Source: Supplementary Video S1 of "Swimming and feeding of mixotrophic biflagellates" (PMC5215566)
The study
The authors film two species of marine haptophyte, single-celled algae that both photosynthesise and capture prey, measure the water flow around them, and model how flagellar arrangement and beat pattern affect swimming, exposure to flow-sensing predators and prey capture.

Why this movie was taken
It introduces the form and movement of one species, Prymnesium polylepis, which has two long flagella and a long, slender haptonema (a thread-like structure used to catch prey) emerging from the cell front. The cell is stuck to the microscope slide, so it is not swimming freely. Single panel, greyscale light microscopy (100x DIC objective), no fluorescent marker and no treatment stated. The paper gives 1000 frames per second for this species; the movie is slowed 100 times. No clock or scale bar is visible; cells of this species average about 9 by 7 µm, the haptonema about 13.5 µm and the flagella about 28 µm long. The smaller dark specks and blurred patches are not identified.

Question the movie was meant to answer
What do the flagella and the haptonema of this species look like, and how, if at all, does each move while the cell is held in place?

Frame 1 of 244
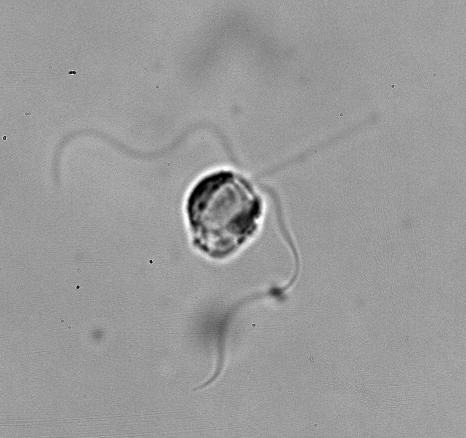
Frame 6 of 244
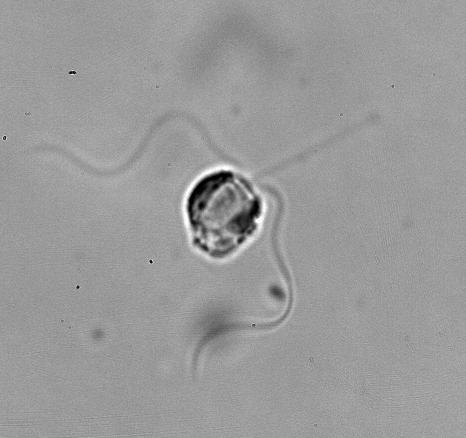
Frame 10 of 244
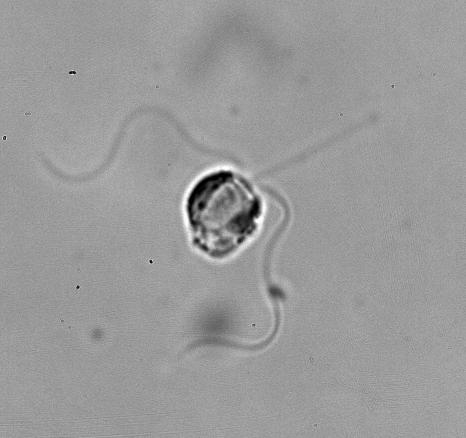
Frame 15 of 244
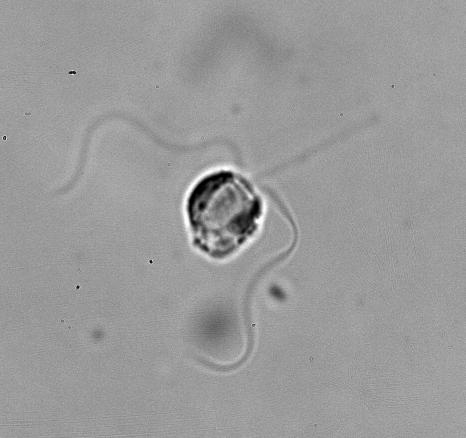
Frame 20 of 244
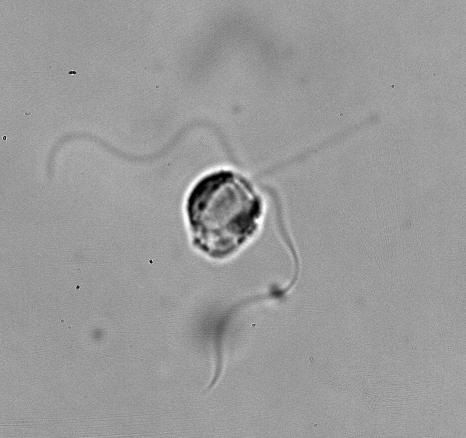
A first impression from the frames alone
The two flagella hold one frequency at about a quarter-cycle offset, neither in phase nor in antiphase. Both shafts repeat about every 19 frames for roughly thirteen beats. The focused flagellum starts each outward bend about five frames before its partner, and neither gains a beat. Simple symmetric coupling between identical oscillators usually favours in-phase or antiphase, so a lasting intermediate offset suggests asymmetric coupling, slightly different intrinsic rates pulled together, or delay through basal fibres or flow (inference). Staggered strokes might also smooth thrust or flow past the haptonema in a free cell (guess). Thirteen beats cannot exclude two well-matched independent oscillators.

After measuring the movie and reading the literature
Two algal flagella beat out of step
In one stuck algal cell the two flagella beat at nearly the same rate about 0.3 of a cycle apart, but the gap wanders during the 0.24-second clip, and the source paper already says that this timing shows no clear pattern and changes between cells and over time.

The deciding tests, long recordings of many cells and removal of one flagellum, cannot be run on this material. The evidence is one stuck cell, 12-13 beats.

The cell is a haptophyte with a nearly motionless haptonema (0.09-0.28 pixel at the beat frequency) and two flagella thrown back on either side. I followed each flagellum's angle from the haptonema axis on circles around the cell front, and rebuilt the shafts to compare equal distances along them. Both repeat every 18.7-18.9 frames, about 53 beats per second, with rates agreeing to about 0.5%. The focused flagellum swings outward first in 13 of 13 beats, by 5.25 +/- 0.74 frames. At matched distances its lead is 0.29-0.33 cycle. The insertions are hidden. A relative error of 10 pixels in their position leaves the lead at 0.22-0.41; an error of 20-30 pixels could make it antiphase. So the reader's offset is probably real in this cell, but its exact value is not secure.

The word 'hold' is too strong. The lead falls to 0.20 cycle and rises to 0.33, a range of 0.12-0.14 at five distances, whereas two points on the same flagellum disagree by only 0.016-0.037. Two unconnected simulated flagella with the measured jitter and nearly equal rates wander as much. Simulated coupling that restores the offset within about a beat never wanders so far; slower coupling remains possible. Against full independence stands the close rate match: a 5% mismatch would have shown. An apparent tendency of one flagellum to speed up as the other slows is no more than chance.

What is seen is a lead, its wander and the rate match. Coupling, its asymmetry, and any benefit to thrust or to flow past the haptonema are untested.

No other movie can test the finding. The free cell of this species (S3) has flagella lost among tracers; S2 and S4 show another species. The source paper gives the general answer: the phase shift 'does not show a clear pattern and varies across individuals and over time'. Its Fig. 2a-d draws unmatched bends in a free cell; Figs 1a and 4 and the supplement plot no phase. A small persistent lag in locked beating is well measured in Chlamydomonas (PMC3973360).

Conclusion: a probably real, wandering offset in one cell, already covered in words by the source paper. Only this cell's numbers are added; a preferred intermediate phase is not supported.

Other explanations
(1) Locking at a preferred intermediate offset by asymmetric or delayed coupling (first reader). For: rate match, no slip in 12-13 beats, similar offset at start and end. Against: wander of 0.13 cycle is too large for fast restoring coupling in simulation; uncoupled surrogates do the same; authors report variation between cells and in time. Only slow restoring coupling survives. About 0.2.
(2) True offset is antiphase, and 0.3 comes from a misjudged insertion point. For: bases hidden; a 20-30 px relative error gives 0.38-0.59. Against: this is about 2-3 um (inference from haptonema length), large beside a 9 by 7 um cell. In phase is not reached even at 30 px. About 0.07.
(3) Attachment to the slide sets rate or phase: published period of the two closely studied cells is 30 ms, here 18.8 ms. Untestable here and compatible with the other explanations.

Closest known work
Nearest: PMC5215566 (source, opened): same species and movie; phase shift said to vary without pattern. What is left as new is only the numbers for this one cell (offset about 0.3, wander 0.13 cycle, 0.5% rate match).
PMC3973360 (opened, keyword passages): held Chlamydomonas; a small persistent cis-trans lag within locked beating, with slips, over thousands of beats; intrinsic rates differ by 30-40%. Same: non-zero lag in a held biflagellate. Different: small lag, breaststroke, coupling shown.
PMC7017343 (opened, keyword passages): algal gaits; intracellular coupling favoured; Polytoma uvella flagella largely asynchronous. Different: not haptophytes.
PMC7616080 and PMC4113993 (search abstracts only): antiphase state in a Chlamydomonas mutant; hydrodynamic locking of Volvox cells.
No other haptophyte flagellar-phase paper came up in the searches.

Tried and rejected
Mean pixel spectra returned harmonics (9.4, 6.3 frames) and were replaced by angle tracking. A greedy ridge tracer gave no output and was replaced by radius-wise tracking. Phase in S3 could not be extracted. Anticorrelation of the two phases: dropped, as independent surrogates give it in 19-42% of runs. My first estimate that 20-35 px of base error is needed to reach 0 or 0.5 was replaced by a direct shift test: antiphase is reached at 20-30 px, in phase is not reached at 30 px. 'Still haptonema' replaced by sub-pixel motion at the beat frequency, cause untested.

